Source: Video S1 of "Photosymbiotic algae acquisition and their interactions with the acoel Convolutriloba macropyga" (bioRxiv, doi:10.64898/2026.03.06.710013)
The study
The authors work on a small marine acoel worm whose adults carry green algae in their bodies. Juveniles from eggs hatch without algae. The authors add cultured algae to the water of such juveniles and examine the association using live imaging, confocal and electron microscopy, and transcriptomics.

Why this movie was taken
It is part of the live observation of juveniles kept with algae. It shows a living C. macropyga juvenile (the large, dark body) in seawater with added Tetraselmis sp., strain SAG 35.93, originally isolated from a related acoel, C. longifissura (small, round, greenish cells, single or in clumps). Before exposure, juveniles were kept free of algae for up to five days after hatching. It is one panel of transmitted light in natural colour, with no stain or fluorescent marker, from a Leica DM750 microscope with an ICC50 W camera. The mouth is on the ventral side. There is no caption, clock or scale bar; frame interval, juvenile age and time since algae were added are not stated. Many frames are duplicates.

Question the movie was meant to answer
How does a juvenile behave, and what happens to its body shape and to the algae around it, when algae are in the water?

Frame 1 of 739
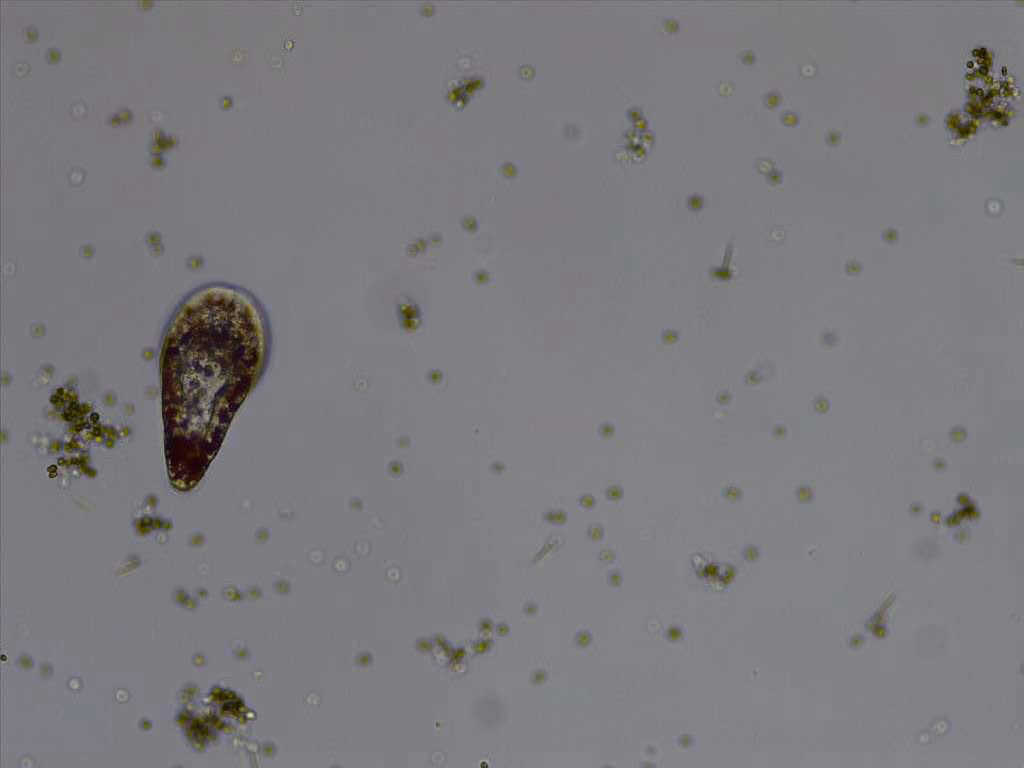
The animal is a juvenile acoel, a soft-bodied worm that glides on a ciliated epidermis and reshapes itself with a muscle grid in the body wall. Acoels have no gut tube or permanent gut cavity: food enters through the ventral mouth and passes into a central digestive tissue. Because these juveniles hatch without algae, each must take its symbionts from the water, and swallowing is the likely route. A swallowed alga could then be digested, expelled or kept alive in the tissue. The movie tests the first steps of this process: how the juvenile moves and deforms among Tetraselmis, and whether it gathers or eats them.

At this moment the worm is extended into a smooth teardrop, with a broad, probably anterior end and a narrow tail, and no sign of strong contraction. Pigment and refractile granules, probably in epidermal and gland cells, darken its flanks and tail, while the paler centre probably marks digestive tissue. I cannot make out any algae inside, though the pigment could hide a few. Outside, the algae lie singly and in clumps, one close beside the worm but not clearly attached; the pale, empty-looking rings are probably shed cell walls or defocused cells. One frame cannot show whether worm or algae are moving.

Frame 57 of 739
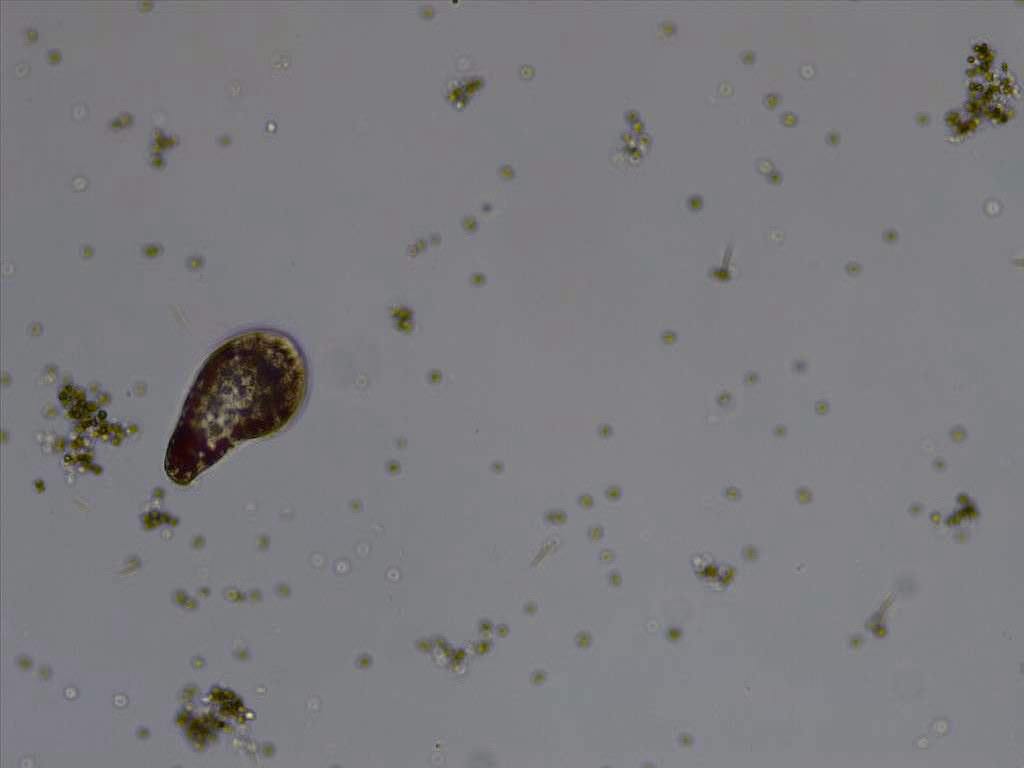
The juvenile is probing from a nearly fixed tail rather than gliding away. It first bends to one side, one flank turning concave as the broad end swings over, probably because longitudinal muscles shorten on that side while those opposite relax. The broad end then spreads into a flattened front with two corners and a shallow dip between them, before rounding up again so that the body ends about a tenth shorter and plumper. With no rigid skeleton, local contraction can push soft tissue elsewhere. While spread, this end comes into sharper focus and its granules stand apart, so it probably thins and presses toward the glass, then lifts. This may be searching or an early feeding posture, but it could also be ordinary exploration.

The worm's cilia are probably already moving water. The alga beside the flank slides tailward along it by several cell widths, drifts outward while slowing, and ends at the edge of the large clump. Small suspended particles ahead meanwhile drift toward the broad end, while most settled cells barely move. No alga is visibly swallowed.

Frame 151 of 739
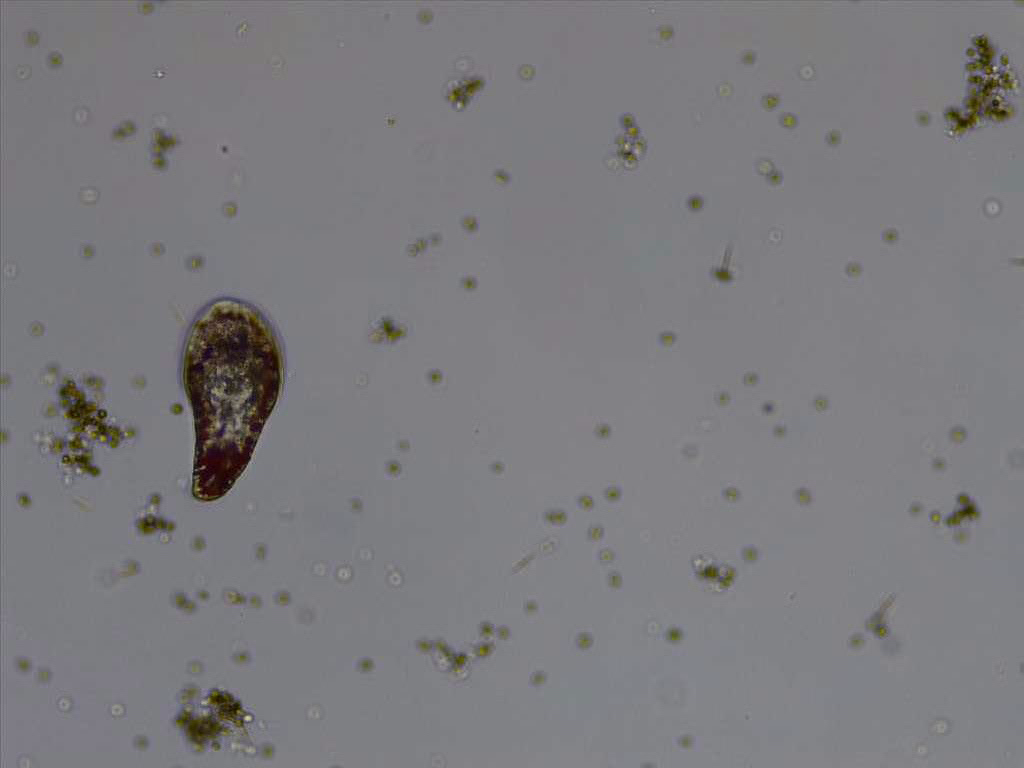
The juvenile keeps swinging and lengthening around a tail that barely travels, while its cilia probably draw water along its surface. It swings back the other way, its tail region briefly curving, then extends, shortens and extends again into a slimmer teardrop. Such cycles fit circular muscles lengthening the body and longitudinal ones shortening it. The tail tip shifts by about three cell widths, so any hold there is loose or is repeatedly renewed.

The algae now give better evidence of flow. One cell of a pair ahead of the worm separates and drifts toward it, slowly at first, then runs quickly tailward along one flank. A small suspended particle also approaches the broad end, speeds past the opposite flank and slows behind the tail. Many neighbours stay put, probably settled on the glass. Ciliary currents would explain this, although Tetraselmis can swim with its own flagella. A dark, round, alga-sized spot also shifts tailward over the pale centre and is lost; it may be a cell swept over or under the body, or an internal structure. I see no ingestion, so transport toward the worm is not yet uptake.

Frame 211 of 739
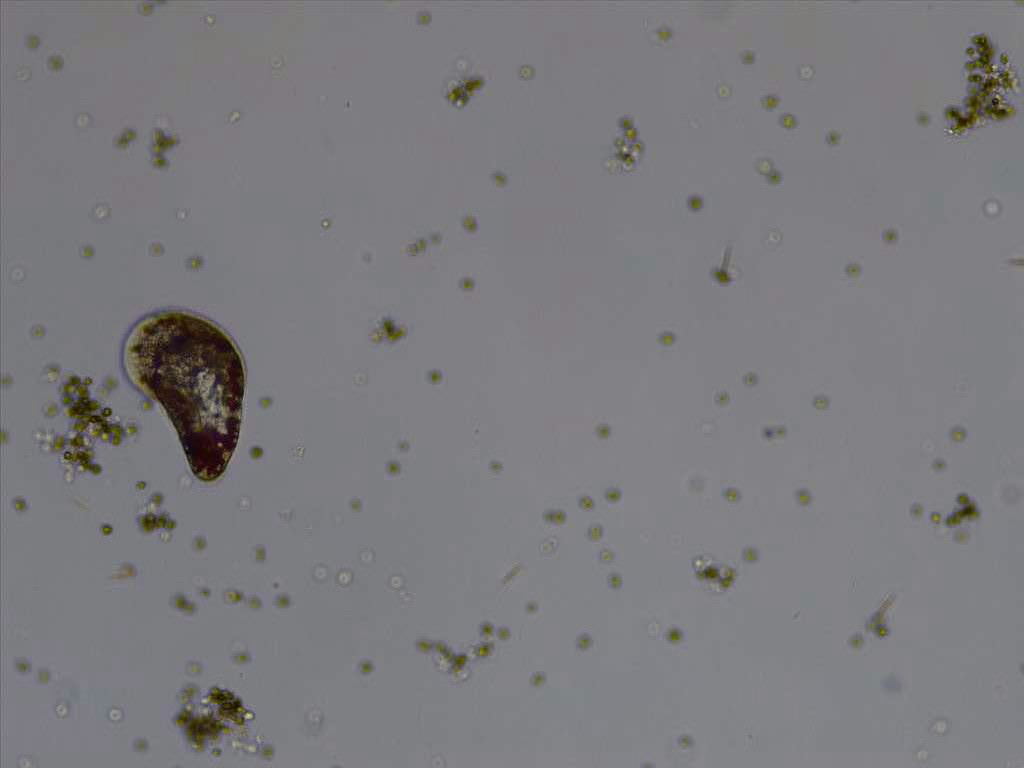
The juvenile shortens and bends toward the large algal clump beside it, while its ciliated surface seems to sweep nearby cells past rather than hold them. The body first becomes plumper; then the flank facing the clump turns concave and the broad end swings over. Longitudinal muscles probably shorten along the whole body, then more strongly on that side. The tail tip moves only slightly, so the swing is mostly bending. It may be drawn to the clump, but it swung both ways before.

The alga beside the flank now has a clear fate: it slides tailward and outward, slowing as it leaves the body. A second, smaller cell follows nearly the same route. Slowing with distance fits a current made by the worm's cilia better than independent swimming. On the opposite, convex side an alga drifts in from ahead, meets the rim beside the broad end and is carried tailward along the flank. Another emerges from the body edge nearer the tail. Dark, round spots shift tailward across the pale centre just before this, so that cell may have been swept over or under the body. The clump stays in place, and I see no swallowing.

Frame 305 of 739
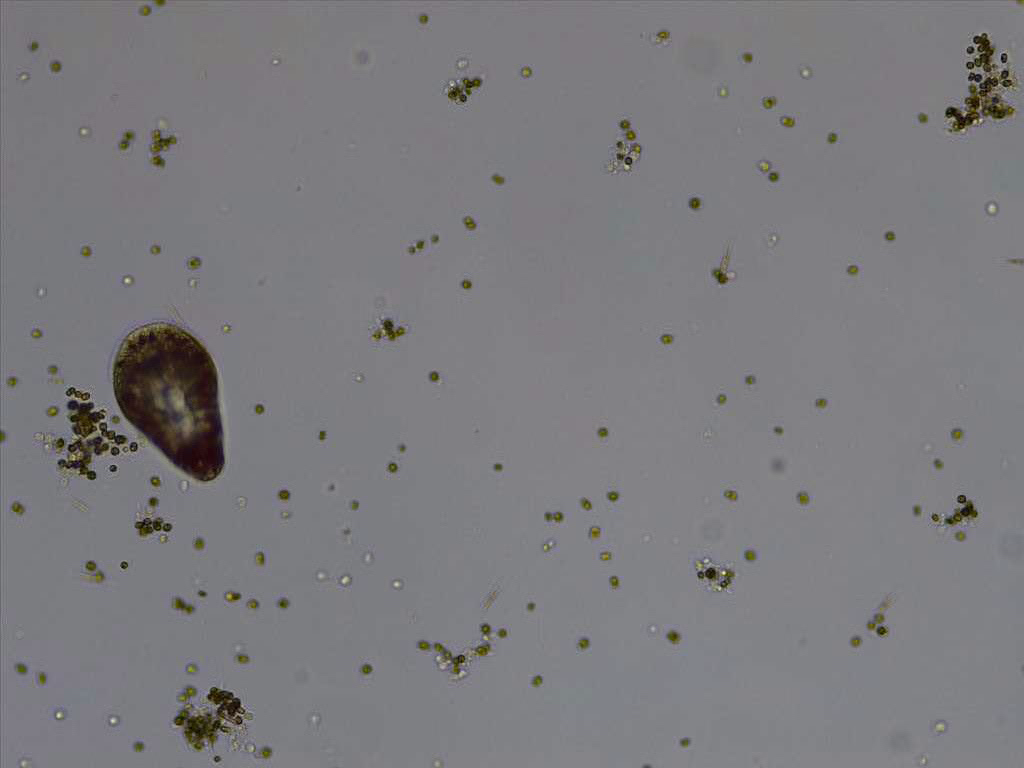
The juvenile completes its bend into the edge of the large algal clump, then relaxes without visibly taking cells from it. The body first folds tighter and shortens as longitudinal muscles on the concave side probably contract hardest, bringing the broad end against the outermost algae. It straightens fairly quickly into a short, plump teardrop, then lengthens slowly while still lying beside the clump, which stays largely in place. The tail tip hardly moves.

On both sides of the worm, free algae drift tailward and outward, slowing as they go. Two released at the outer flank do this, as do two single cells beyond the tail, while settled neighbours stay still. This strengthens the case for cilia beating toward the tail and for the broad end being anterior. That beat should push the worm forward, so something, probably tail adhesion or drag on the glass, is holding it. The mouth is out of view, so uptake during contact cannot be excluded; the algae sharpen across the field, so the focus changed and the body's altered texture is not evidence of it.

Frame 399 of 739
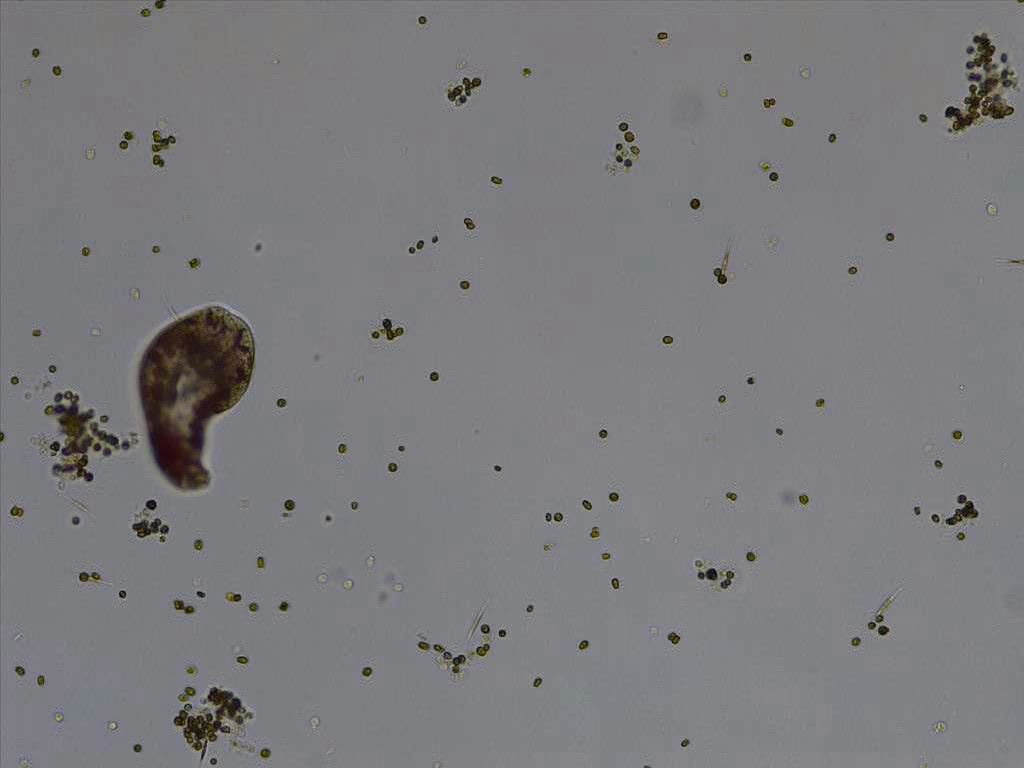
The juvenile pauses beside the large algal clump, then bends away, which weakens the idea that the clump attracts it and fits general exploration. For most of the interval it stays a teardrop, lengthening slightly and settling back. It then shortens quickly, its broad end rounding off from a narrower tail, before swinging away with the far flank concave and the clump-facing flank convex. Longitudinal muscles probably shorten all round first, then mainly on the concave side. The broad end's free edge sharpens and shows separate granules, suggesting it thins against the glass. The tail curves and its tip turns blunt but barely travels, consistent with a loose hold.

Ciliary flow apparently continues while the body is nearly still. A small cell slips tailward and outward past the far flank, slowing steadily; another drifts tailward from the clump's edge. A third drifts until it overlaps a settled cell beside the small clump behind the tail, so the current might help pile algae up. The large clump stays largely intact, and I see no swallowing.

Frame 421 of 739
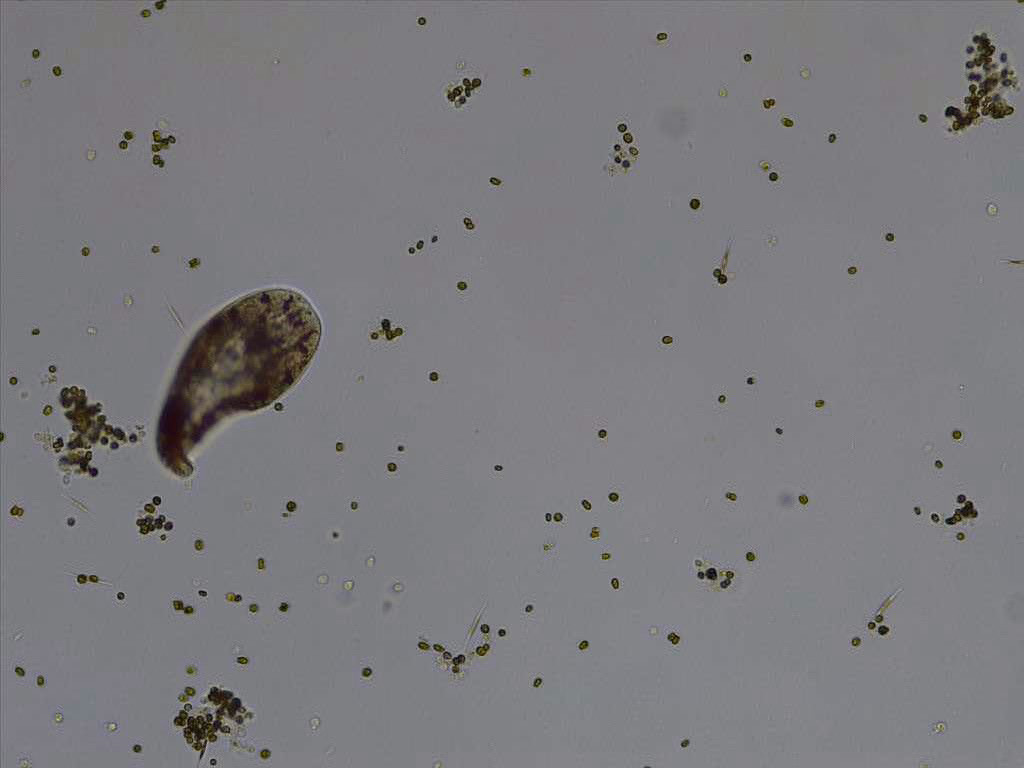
The juvenile relaxes out of its bend and lengthens toward open water, moving its broad end away from the large clump while the narrow tail stays hooked almost in place. Longitudinal muscles probably relax along the concave flank while circular muscles help lengthen the body. The broad end becomes smoother and its granules spread apart, so it may also thin against the glass. A settled alga ahead of the concave flank barely moves; the extending flank reaches it, so this contact comes from the worm's motion.

On the other side, one dark, defocused cell gives the clearest trace of flow yet. It drifts in from ahead of the broad end, speeds up beside the flank facing the clump, then slows near the clump, where I lose it. That path fits ciliary transport, and supports the idea that the current can deliver algae to clumps, though the cell may simply pass above. Behind the tail, the overlapping pair separates but stays beside the small clump. I see no swallowing.

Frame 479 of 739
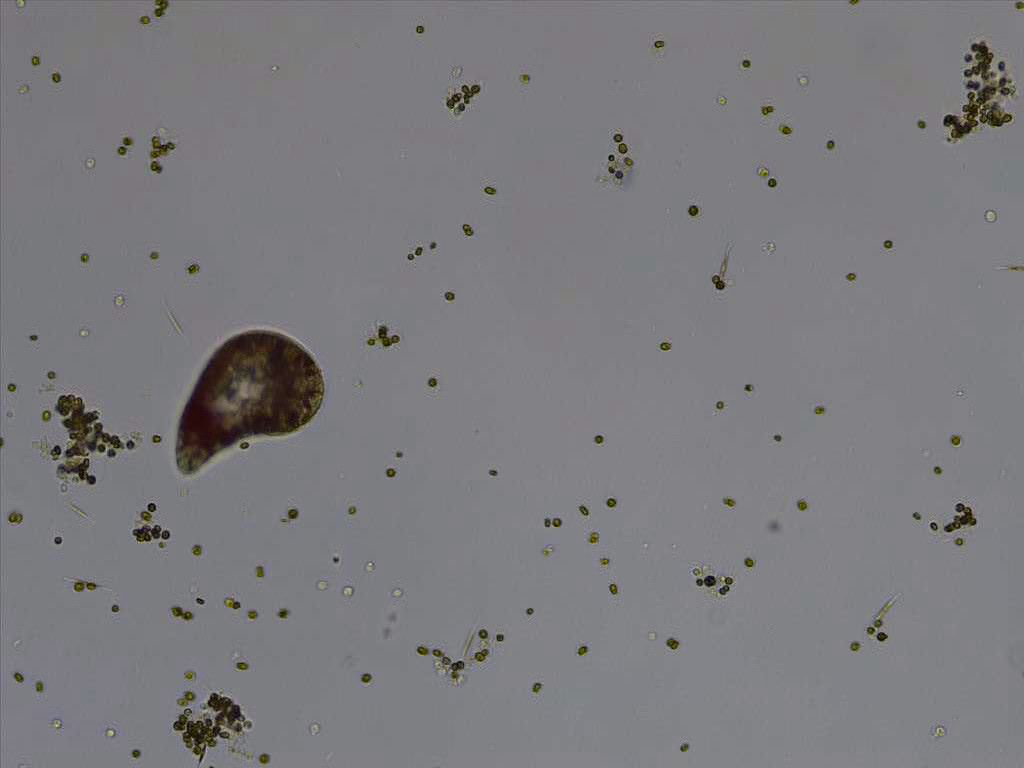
The juvenile pulls back and then bends toward open water again, passing over one alga while drawing another in along its flank. Its tail unhooks as the body shortens by about a fifth into a plump teardrop, probably by longitudinal contraction all round. After a brief hold, the broad end widens and the far flank turns concave, while the tail tip narrows but stays near its old place. Two bends away from the clump in close succession further weaken the idea of attraction to it.

The alga contacted earlier barely moves as the body edge slides across it: it shows briefly through the thin rim, then is lost. It may be hidden against the worm, carried away or swallowed; this view cannot tell. A second alga creeps toward the far flank, then accelerates and slips tailward into the concavity, as expected if cilia pull water in and drive it back. A third emerges from the clump-facing edge near the tail as the body shortens, then creeps outward about two cell widths and slows. These last two remain outside, so delivery to the surface is shown, but uptake is not.

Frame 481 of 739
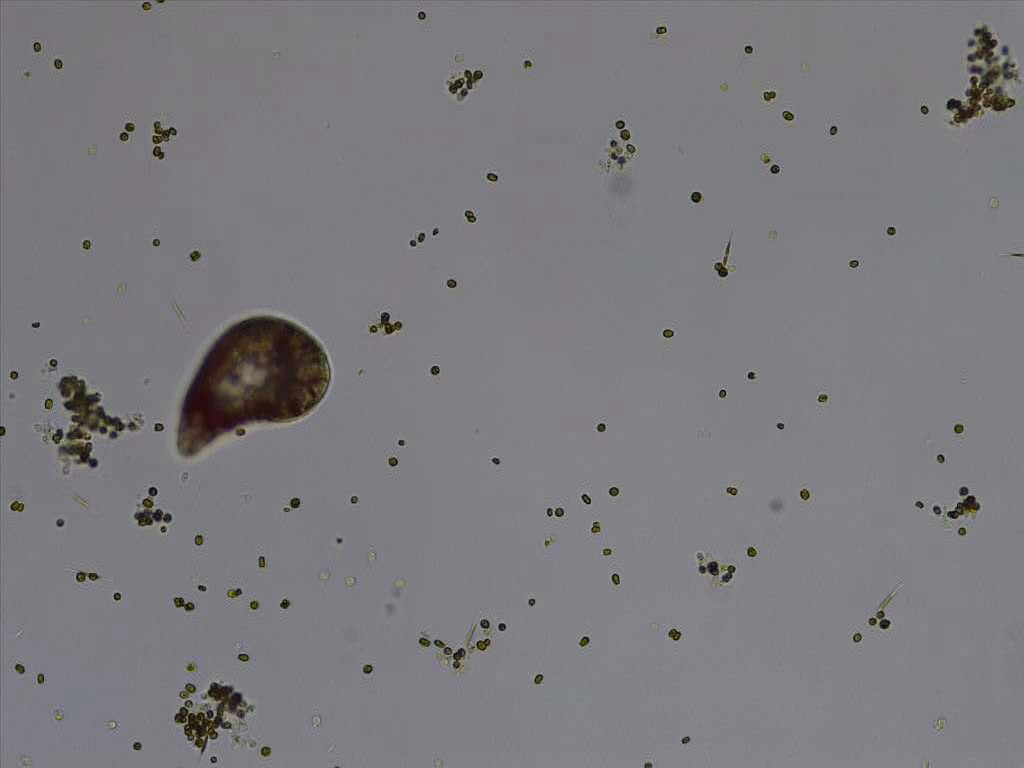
The juvenile holds its bend toward open water, with the same concave flank and planted tail, so the longitudinal muscles on that side are probably still shortened. Worm, clumps and settled algae all jump together because the microscope's field was moved, so this is not gliding or a burst of flow. Measured against the settled cells, the broad end reaches forward slightly and the tail tip draws in a little, both too small to count as a new movement.

The alga in the concavity shifts only about half a cell's width tailward along the flank, still outside the body. That fits continued slow ciliary transport, while the cell between the tail and the large clump keeps its place among its neighbours. The focus also changed, so the blurrier tail and fading pale rings do not show tissue change or loss of cells. The alga that vanished beneath the body has not reappeared, so its fate remains open.

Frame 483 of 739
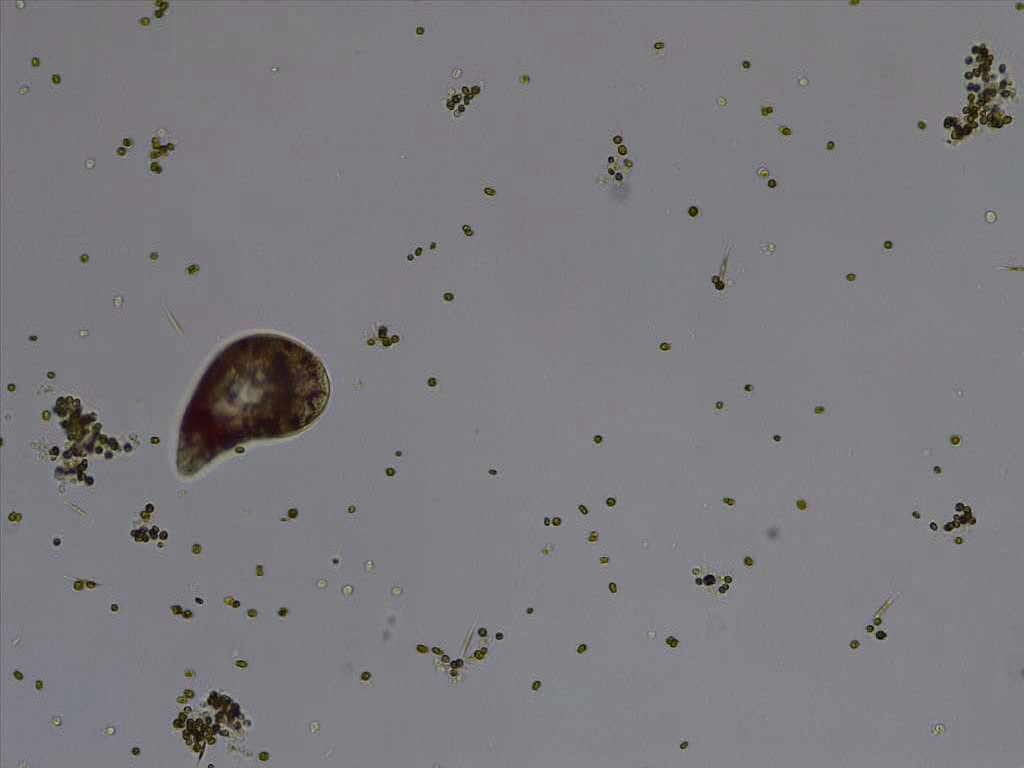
The juvenile still holds its bend toward open water, with almost the same length and concave flank, so there is no sign that the longitudinal muscles probably shortening that side have relaxed. The field moves and refocuses again. Most of the worm's shift is shared by the large clump and the small clump behind the tail, so it probably reflects their height above the glass during refocusing. What remains is a forward gain of about a third of a cell's width, too small here to separate slow gliding from refocusing.

The alga in the concavity keeps almost the same place along the flank and remains outside the body. It may be held briefly in slow water or mucus, but the interval is too short to say ciliary transport has stopped. The pale rings and the broad end's granules sharpen again, confirming that their earlier fading was optical. The alga that vanished beneath the body is still not visible, and I see no swallowing.

